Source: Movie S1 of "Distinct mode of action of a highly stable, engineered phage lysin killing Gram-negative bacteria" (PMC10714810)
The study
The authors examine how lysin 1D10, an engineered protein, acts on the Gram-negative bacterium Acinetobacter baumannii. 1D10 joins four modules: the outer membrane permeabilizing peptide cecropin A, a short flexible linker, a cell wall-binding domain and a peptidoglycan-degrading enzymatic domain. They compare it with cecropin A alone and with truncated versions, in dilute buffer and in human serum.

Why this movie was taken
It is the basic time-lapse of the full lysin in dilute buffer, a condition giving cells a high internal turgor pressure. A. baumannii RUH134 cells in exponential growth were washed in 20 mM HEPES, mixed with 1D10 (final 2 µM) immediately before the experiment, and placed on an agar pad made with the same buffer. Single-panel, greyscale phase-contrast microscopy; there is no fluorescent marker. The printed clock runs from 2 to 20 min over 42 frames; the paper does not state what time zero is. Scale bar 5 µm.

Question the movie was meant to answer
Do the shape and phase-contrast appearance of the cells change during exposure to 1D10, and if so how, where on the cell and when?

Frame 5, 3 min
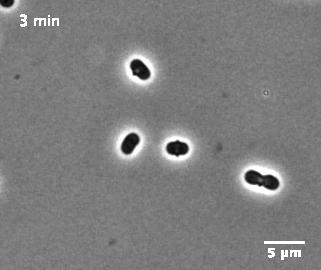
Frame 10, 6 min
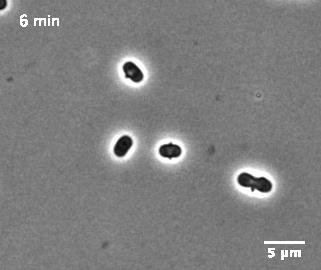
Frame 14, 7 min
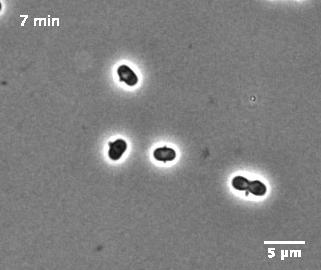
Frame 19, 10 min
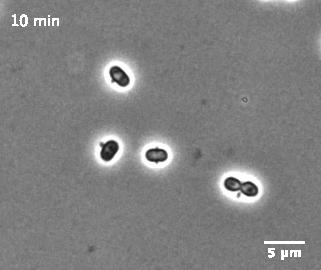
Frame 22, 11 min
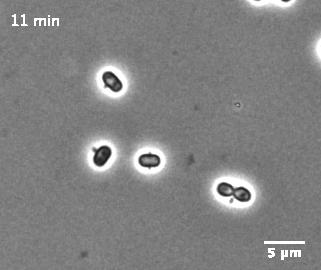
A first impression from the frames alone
Paired bumps and the later dark band may be one circumferential collar rather than two knobs plus a septum. Frames show the waist turn into opposed bumps in one frame step, with both flanks yielding together. Once the interior pales (about frame 25 on) a darker band joins exactly those two bumps. The notes read the band as a partial septum. Inference: a ring-shaped membrane ridge seen side-on would also give two edge bumps and a band between them, and the band would be hidden while the cytoplasm was dark. That would mean a whole hoop of wall gave way, whereas the lone and fourth cells show one knob each, so there may be two failure modes: hoop and point.

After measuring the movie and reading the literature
Two waist bumps; dark band not a collar
One bacterium treated with an engineered lysin sprouted two opposite bumps at its waist, but the dark band seen later in the same plane also forms in pinched cells that have no bumps, so it need not be a ring-shaped bulge seen side-on.

An engineered lysin makes Acinetobacter cells bulge where they divide. In Movie S1 one cell grows two opposite bumps at its waist, and later a dark band crosses the same plane. The proposal was that both are one ring-shaped bulge seen side-on. The test that would settle this, optical sections with membrane and wall labels, cannot be done on an unlabelled single-plane movie.

Seen: the bumps are real. Both flanks are flat in frame 2, project 0.12-0.15 µm in frame 3, and peak near 0.18 µm at the same axial position. This is one cell; no other movie shows such a pair. The late band is real too, about -33 grey levels.

The band was not simply hidden in dark cytoplasm. From frame 3 to 18 the same plane is paler, by up to 30 levels, and it darkens only after about frame 20 while the bumps fade.

Cells without bumps show that a band needs no bulge. In Movie S6, where the enzyme domain is absent, five cells could be followed throughout: both pinched ones gain the band (-85, -53) and none of the three unpinched ones keeps one. A pinched cell under cecropin alone also has it. Both single-knob lysin cells end without it. A rough optical simulation points the same way: where interiors outshine the background, a waist is dark and a collar pale.

Several measurements run against the constriction reading. A waisted, knobbed lysin cell on the right has almost no band (-7), the slightly pinched left cell has none, and over all 11 tracked cells pinch depth and band are not significantly related (rho 0.47, p 0.14). An unpinched S6 cell darkens transiently (-23), and near-saturated lobes may hide weak bands. So 'constriction or partial septum' is the best explanation, at about 65%, and is inferred.

Whether the bumps were two blebs or a brief hoop stays open. A dense hoop could look pale, as the plane does early, but single-knob cells pale as strongly, on the knob's side in the top cell. A faint speck opposite the right-hand cell's knob hints at unequal pairs, so two failure modes cannot be claimed.

The paper reports septal bulging and phase change from the septum, and its Fig. 2E shows a dark waist without bulging. Beyond the source, the nearest paper read describes pale zones preceding blebs under cathelicidin. What remains is small: one cell bulging on both flanks, and a reversal of midplane contrast. The unified collar is not supported.

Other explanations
(a) One circumferential collar producing both bumps and late band: ~7%. FOR: simultaneous, coplanar, near-equal bumps; band edge to edge (1 cell). AGAINST: bands in bump-free cells (2 of 5 S6, 1 in S3); late polarity in the simulation; pale-then-dark sequence.
(b) An early hoop bulge (frames 3-15) plus a separate later band: ~20%. FOR: in a dense cell a simulated collar looks pale, as the plane does early; early paling is roughly symmetric across the cell (+6..+13..+6, frame 4). AGAINST: 2 of 2 single-knob cells show the same or stronger paling (top +47, left +39), one-sided in the top cell (+3 far side, +45 knob side, frame 4). Not excluded.
(c) Late band from redistribution of contents into two halves, with no wall structure: ~8%, included because pinch depth predicts the band imperfectly.
(d) Focus or halo artefact: cannot make the frame 3 bumps (three contour levels; the left cell is unbumped until about frame 11), but affects band sign and apparent bump shrinkage.
(e) Two failure modes, hoop and point: cannot tell. Paired bumps were seen in 1 cell and single knobs in 2 isolated cells; the azimuth of a bulge is unknown.
Early paling as local cytoplasm loss is the authors' account in spirit; its polarity is ambiguous here.

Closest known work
Nearest: PMC10714810 (source, opened): the same movie, septal bulging and phase change from the septum; does not describe paired bumps or the band in the passages read.
PMC6737244 (opened, passages): cathelicidin on V. cholerae gives low-contrast zones, then membrane blebs from them, at sites of active peptidoglycan turnover. Same: local paling with blebs. Differs: peptide, species, no enzyme; no paired waist bumps in the passages read.
PMC13423804 (opened, passages): E. coli without PBP1b lyses from septal lesions with blebs under osmotic shock. Same: weak division site. Differs: mutant, no lysin.
PMC8372035 (opened, passages): a wall hole gives a partially subtended spherical membrane bulge under beta-lactam. Differs: no ring bulge in the passages read.
PMC10269673 (opened, passages): FtsE overexpression gives mid-cell bulging from excess wall synthesis. Differs: slow, living cells.
Left as new: only that one cell bulged on both flanks within 30 s, and that the midplane's contrast reversed from pale to dark.

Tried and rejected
I first read the early pale midplane as refuting any collar. The simulation showed polarity reverses with optical path, so I withdrew that. Both phase-plate signs were run; only the one giving dark cells was used. The claim that pinch depth predicts the band was tested on 11 cells: clean in the five full-length S6 tracks, not significant overall, and contradicted by the right-hand and left 1D10 cells. Two of the 11 tracks are poor (S3 left, 4 frames; S6 cluster, starts at frame 15); the S3 right cell has 10 frames. The right-hand 1D10 cell gave 5 frames. The 1D10 dividing cell (-109 at midplane) is nearly two cells, so it is weak support. Growing halo and over-bright interior (bright pixels 503 to 920) resemble rising optical path, but focus and display scaling cannot be separated. Off-centre crops were not used for numbers.

